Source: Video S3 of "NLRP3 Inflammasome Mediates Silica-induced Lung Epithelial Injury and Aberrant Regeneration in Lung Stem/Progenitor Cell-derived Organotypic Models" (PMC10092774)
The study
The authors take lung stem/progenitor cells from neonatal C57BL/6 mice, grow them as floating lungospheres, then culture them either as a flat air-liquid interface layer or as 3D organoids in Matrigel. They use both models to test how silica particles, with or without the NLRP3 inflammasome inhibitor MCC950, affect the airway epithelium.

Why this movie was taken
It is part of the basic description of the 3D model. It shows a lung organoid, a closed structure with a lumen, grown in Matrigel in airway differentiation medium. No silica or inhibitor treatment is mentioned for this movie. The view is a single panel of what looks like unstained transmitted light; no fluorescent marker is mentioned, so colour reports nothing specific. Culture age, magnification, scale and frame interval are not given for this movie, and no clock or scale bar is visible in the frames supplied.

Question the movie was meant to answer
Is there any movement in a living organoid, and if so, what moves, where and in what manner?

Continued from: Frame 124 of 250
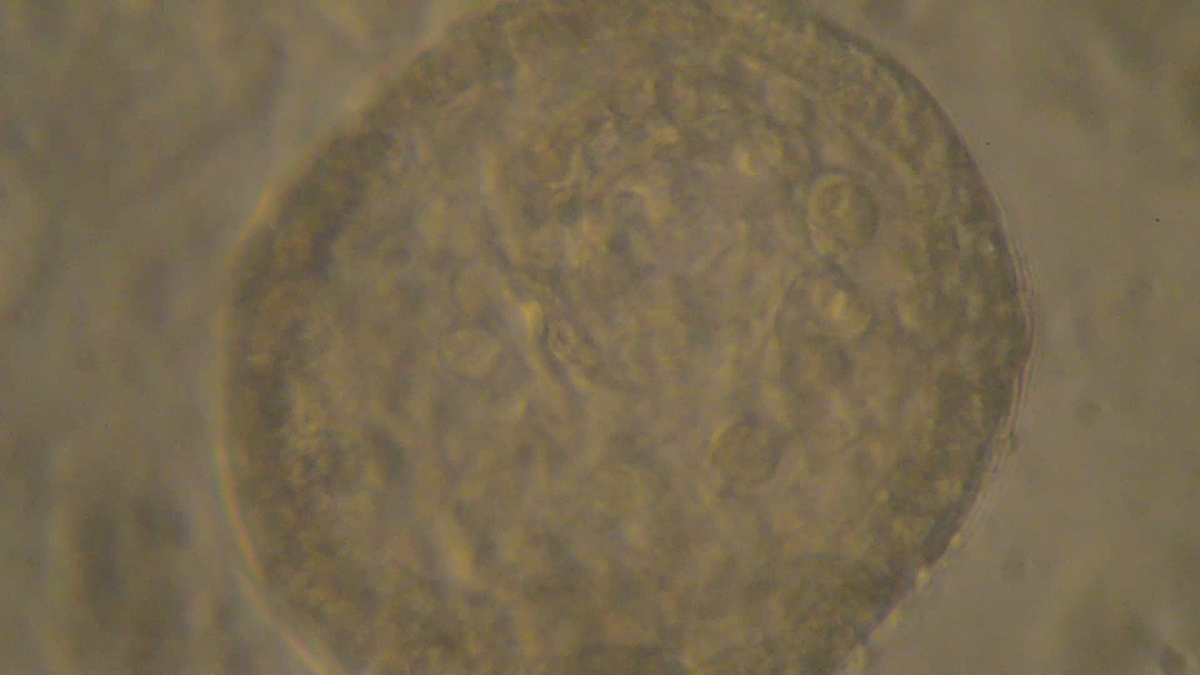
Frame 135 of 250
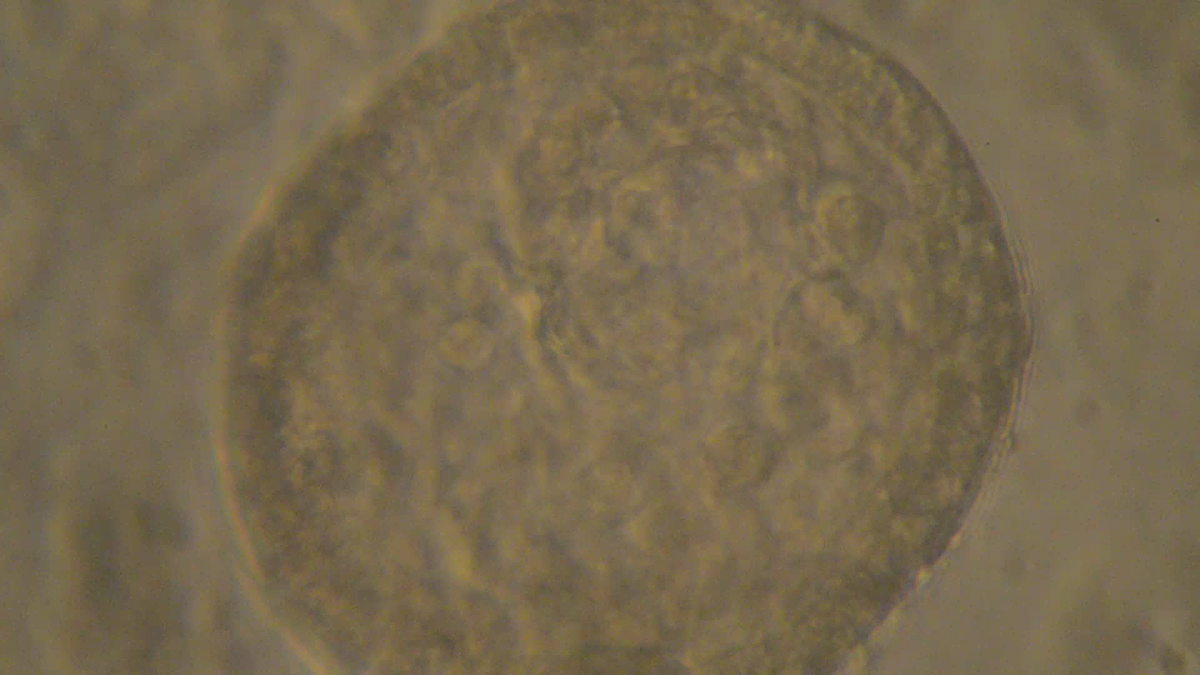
The organoid's contents turn about another two degrees clockwise, with nearly all of the tracked inner material moving the same way. The upper body near the side wall moves mainly down along it by about a fifth of its width, losing its inner ring and becoming a darker disc with a bright crescent; the one below descends and gains a dark arched edge. The body beyond the patch moves inward along the lower side and blurs. The bright knot and the pale body climb on the far side as the pale body sharpens into a ring. The strand's lens-shaped loop shrinks to scattered fine lines.

The movement along the wall is part of a sustained circulation, not an isolated nudge. The loop was short-lived while its knot kept moving, which fits deformable mucus or a flexible cell edge carried with the mass. Ciliary stirring explains the shared direction, though the cilia themselves are not visible.

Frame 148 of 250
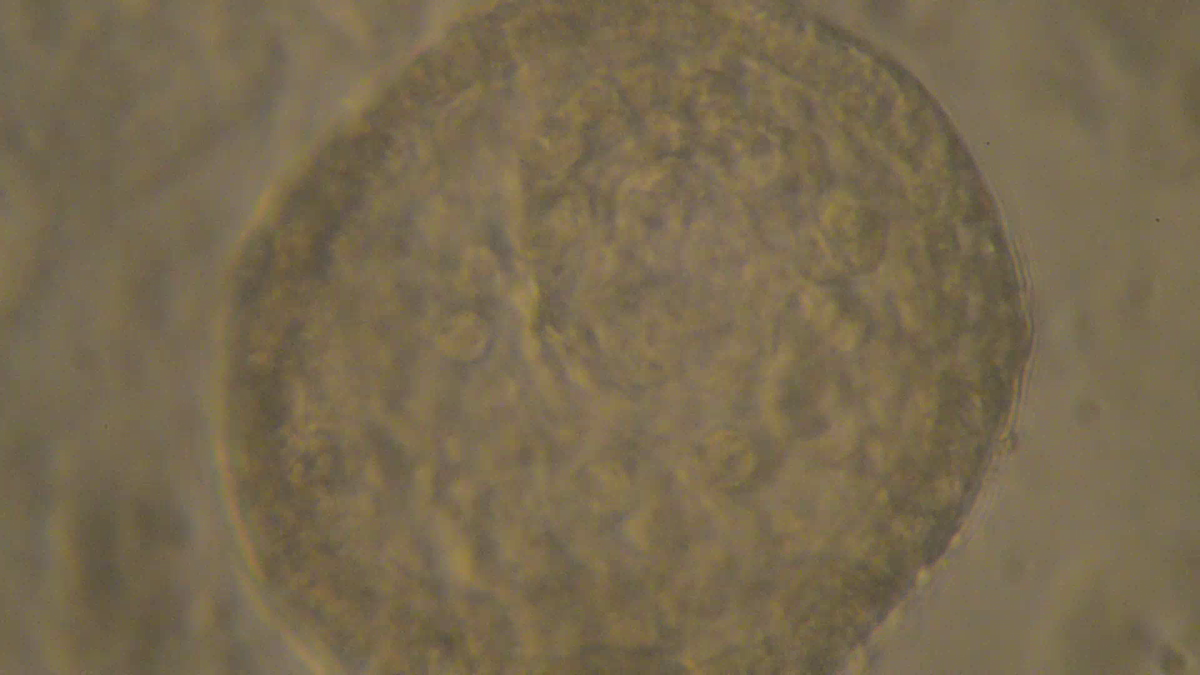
The organoid's clockwise turning continues at a slower pace, and the upper rounded body near the side wall keeps descending along it. That body shows a bright inner ring as the dark arched edge below it fades, and the body under it moves down and inward. Across the strand, the pale body climbs by about a tenth of its width and changes from an even ring to an oval with a shaded edge; the bright knot beside it climbs as well. Beyond the patch, the rounded body moves inward along the lower side and regains a clear ring. In the patch, a dark centre forms within a pale area under a pale arch.

Outlines return at new positions, so the apparent reversals are changes of depth or tilt along the way. Cells and mucus carried by cilia would keep progressing like this. The slower pace has no visible cause, and beating remains unseen.

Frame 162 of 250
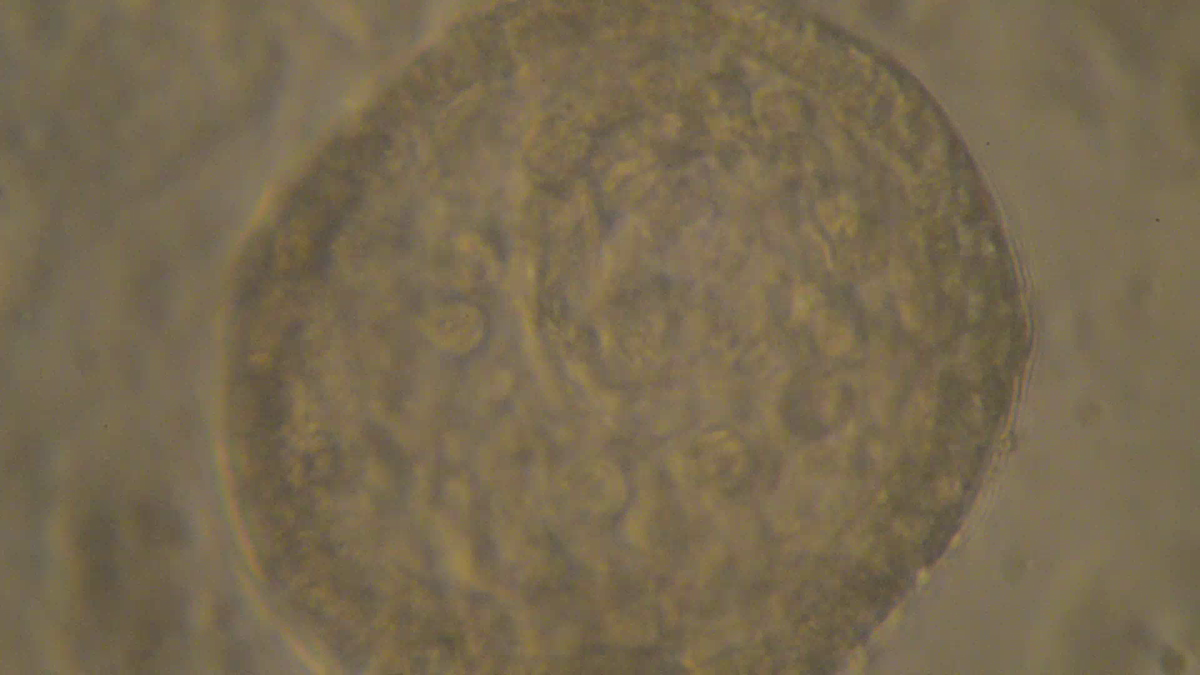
The organoid's circulation brings new rounded bodies into view as others fade, still clockwise and at the slower pace. The pale body across the strand climbs by about a tenth of its width and changes from an oval to a ring. Near the side wall, a shaded crescent descends and closes into a dark-rimmed, cell-sized disc, and the body beyond the patch moves inward along the lower side. The upper rounded body that had been descending beside the side wall loses its disc edge, leaving a thin bright line, and can no longer be followed with confidence. Another outline emerges under the upper wall, and in the patch the pale arch breaks up beside a new oblique dark fold.

Bodies that appear and disappear while the wall stays equally sharp are probably passing in and out of the focal plane as they circulate. This is what a rotating, partly transparent mass would show. Ciliary drive is likely but not seen.

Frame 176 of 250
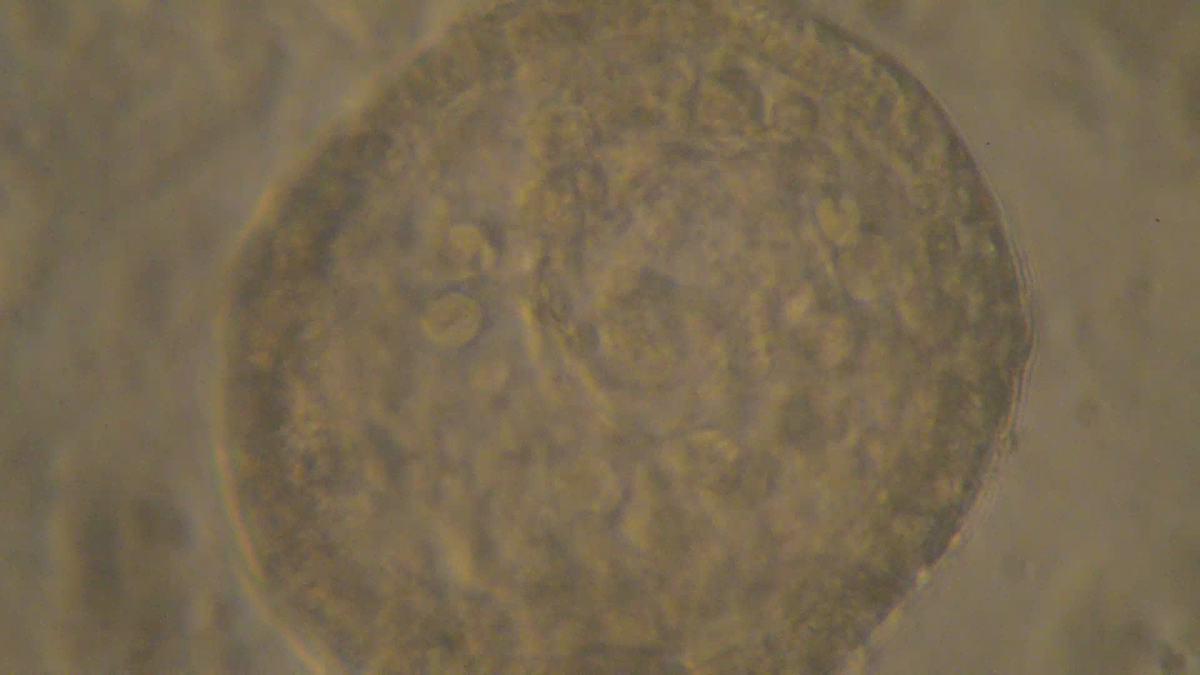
The organoid's inner mass keeps turning clockwise, now with a row of rounded bodies visible along the top of its circuit. Two neighbouring bodies below the upper wall gain dark outlines from about a third of the way through and both move toward the side wall. The pale body across the strand climbs and becomes a crisp disc with an oblique inner mark, while a smaller body above it rounds up. The dark-rimmed disc nearer the side wall descends as it softens to a shaded patch, and the lowest ring moves inward as it blurs.

Movement one way along the top, down one side, back along the bottom and up the other closes the circuit, so a tilt or focus change is no longer needed. In the patch, the oblique dark fold bends into a rounded, cell-sized outline over a deepening dark spot, probably a cell or mucus fold tilting as it is carried. Ciliary beating is still not resolved.

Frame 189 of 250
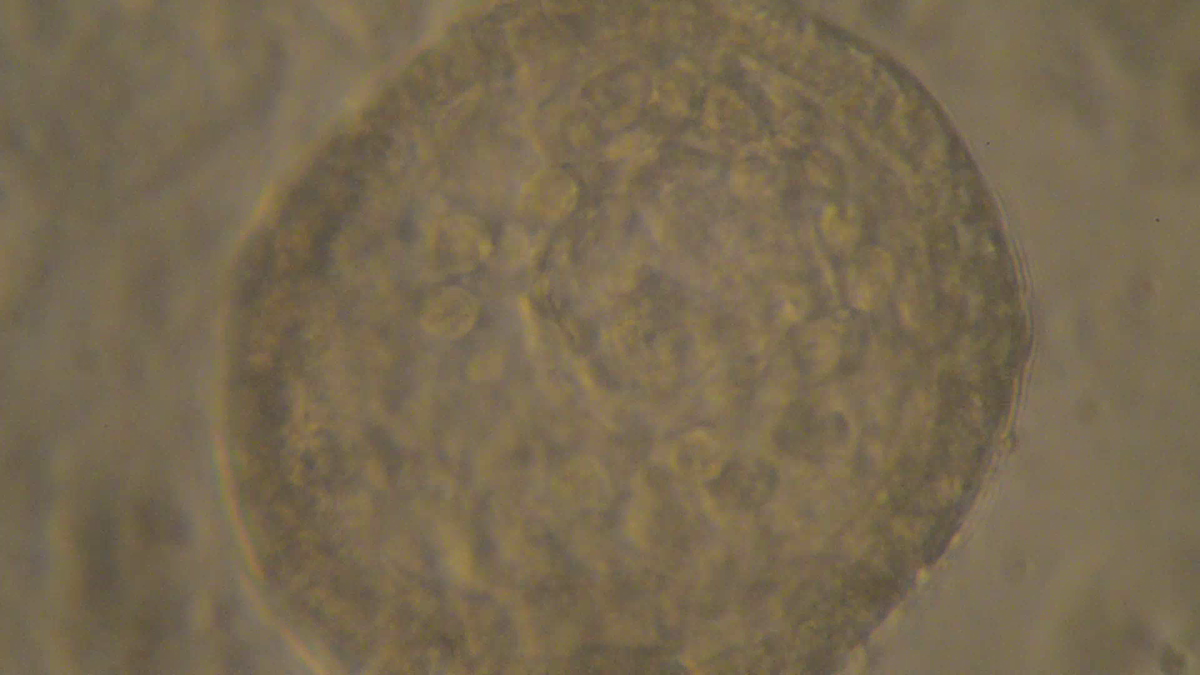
The organoid carries a group of packed, cell-like bodies along under its upper wall, still clockwise. Over the second half of the interval, the two bodies outlined there are joined by neighbours with shared, angular borders, and the group shifts toward the side wall while the outer wall behind it stays still. They are therefore part of the moving contents rather than the fixed outer wall: either a clump of shed cells held by mucus or an inner sheet that turns as a unit.

At the upper end of the strand, a dark-flecked area resolves into a smooth, round body that climbs toward the upper wall, with a dark curved border running down from it. The border partly encloses a smoother area at the centre of turning. Across the strand, the crisp disc climbs slightly as it loses its oblique mark, and the shaded body near the opposite side wall descends. Cilia could turn such a mass; shared borders leave inner-layer migration possible.

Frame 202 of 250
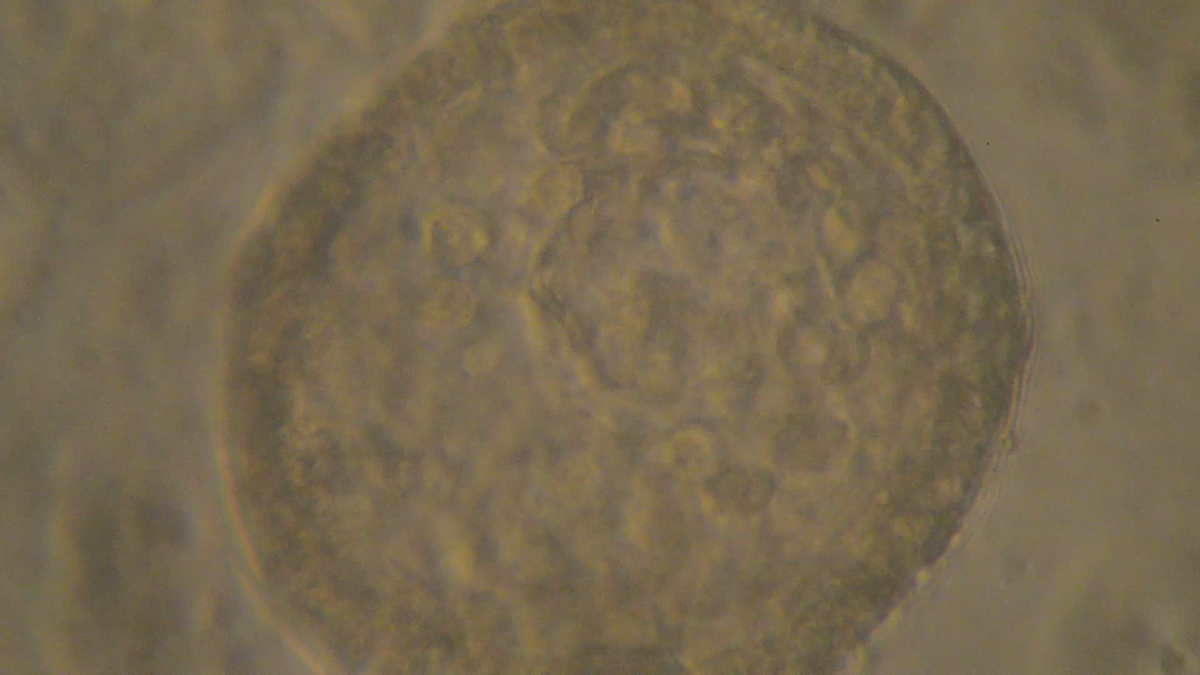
The organoid now shows a nearly continuous scalloped border around its smoother central area while cell-sized bodies outside it keep circulating clockwise. The smooth round body at the border's upper end climbs toward the upper wall, the packed bodies beneath that wall move toward the side wall, and a rounded body near that side moves inward. Along the bottom, a ring and a dark, angular body with a complete outline both move toward the far side. The disc across the strand climbs a little as it fades.

The dark edge below the round body strengthens and meets the old strand, so the strand may be part of this border. Since cells circulate outside the border and inside the outer wall, it is probably a surface within the luminal contents, such as the edge of a mucus globule or cell clump, rather than the organoid's fixed apical edge. The central area's granular dark patch softens without a clear path. Cilia could drive the surrounding motion but are not seen.

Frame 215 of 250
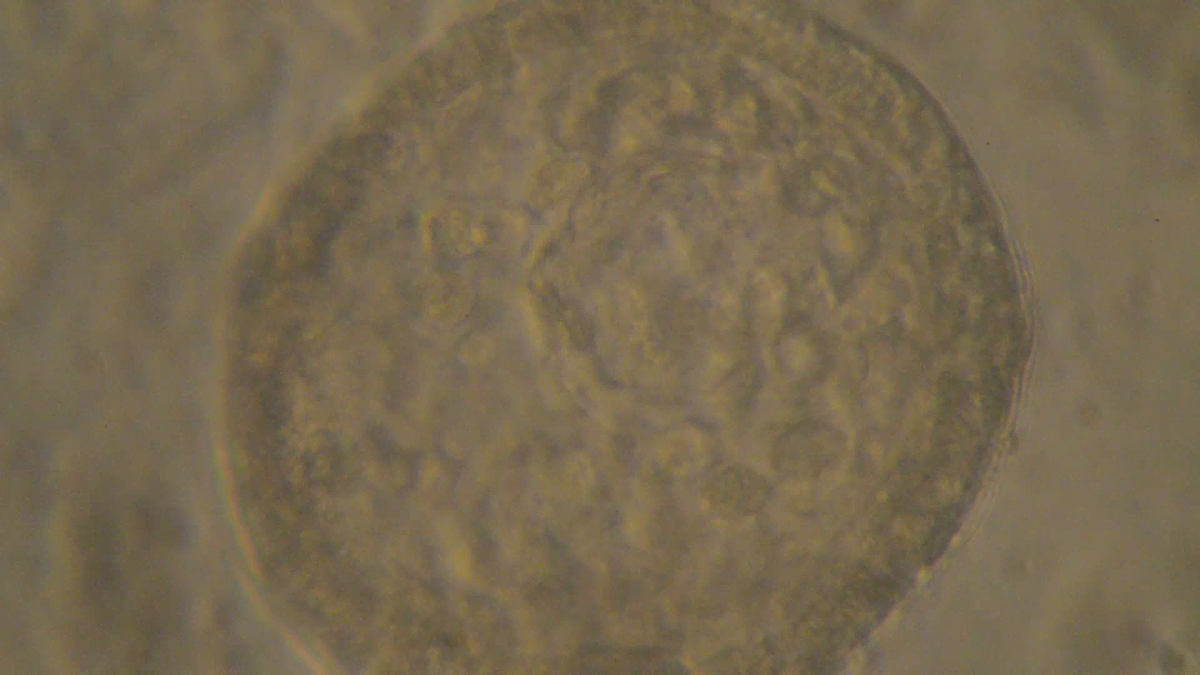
The organoid's cell-sized bodies keep circulating clockwise around the bordered central area, although the border's lower side toward the strand stays in place. Above the border, the packed bodies under the upper wall move toward the side wall, and the single line beneath them gives way to fine nested arcs as the round body at its upper end climbs and loses definition. On the opposite side, a ring-like body moves inward by more than a tenth of its width as it becomes a disc with a bright centre, and its lower neighbour descends. The dark angular body at the bottom creeps toward the far side.

Motion past a nearly still lower edge means that the contents do not turn as one rigid ball. That edge may be mucus or a fold that is held in place, with cells and softer material swept around it. Small flecks inside the central area shift slightly toward the side wall. Ciliary stirring could produce this flow, though no cilia are resolved.

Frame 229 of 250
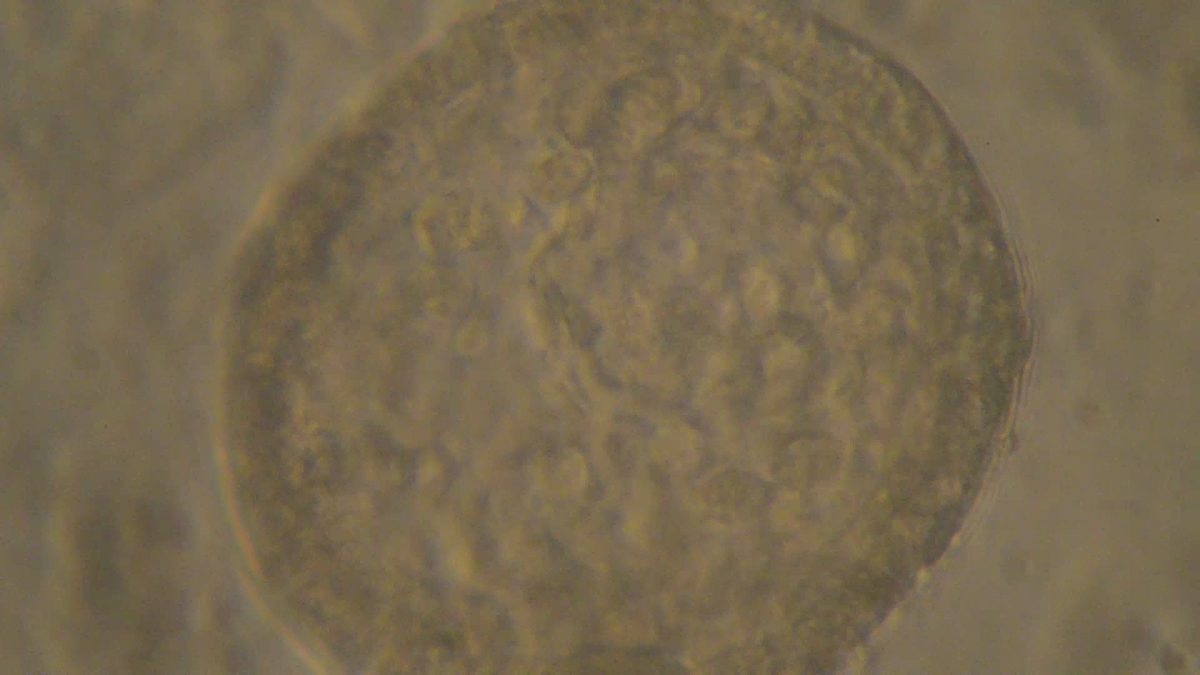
The organoid's contents continue clockwise around a lower border that hardly moves. The packed bodies under the upper wall shift toward the side wall as the nested arcs beneath them fade, and the round body at the border's upper end climbs and regains a curved edge. On the opposite side, the bright-centred disc broadens under a dark cap, the body above it becomes rounder and brighter, and both edge inward; a shaded body below them descends by about a tenth of its width. Along the bottom, the dark angular body moves toward the far side.

Each body moves only a fraction of its width in this short stretch, but the directions again fit one circuit, while the outer wall shows no displacement or blur. Cells bordering and partly overlying the smoother area suggest a layered mass of cells and mucus instead of clear, empty lumen. Cilia on the surrounding wall are the likely motor, but their beating cannot be seen here.

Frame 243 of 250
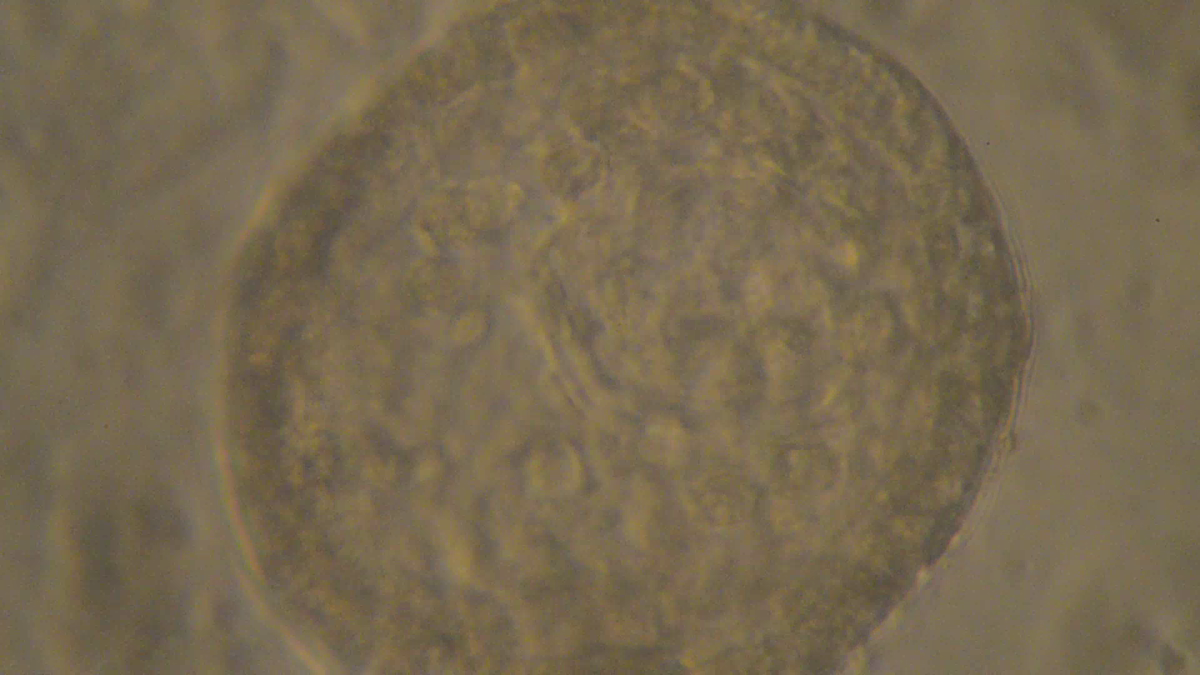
The organoid's inner mass turns almost two degrees clockwise, fastest under the upper wall. The bodies there lose their rounded outlines and give way to short streaks as they sweep toward the side wall, and the round body at the border's upper end climbs. On the side-wall side, the bright-centred body gains a dark spot, then fades while moving inward and down, and a shaded body below it descends. A body below the border sharpens into a disc and moves toward the far side by more than a tenth of its width.

The border's lower side again keeps its position but now reads as two or three roughly parallel lines. Layers of mucus or a cell fold, changing shape as material passes, could look like this. A moving top and a still lower edge show shear within the contents, not a change of focus through stationary cells. That is expected of soft material stirred from its edges, probably by cilia, though none is visible.

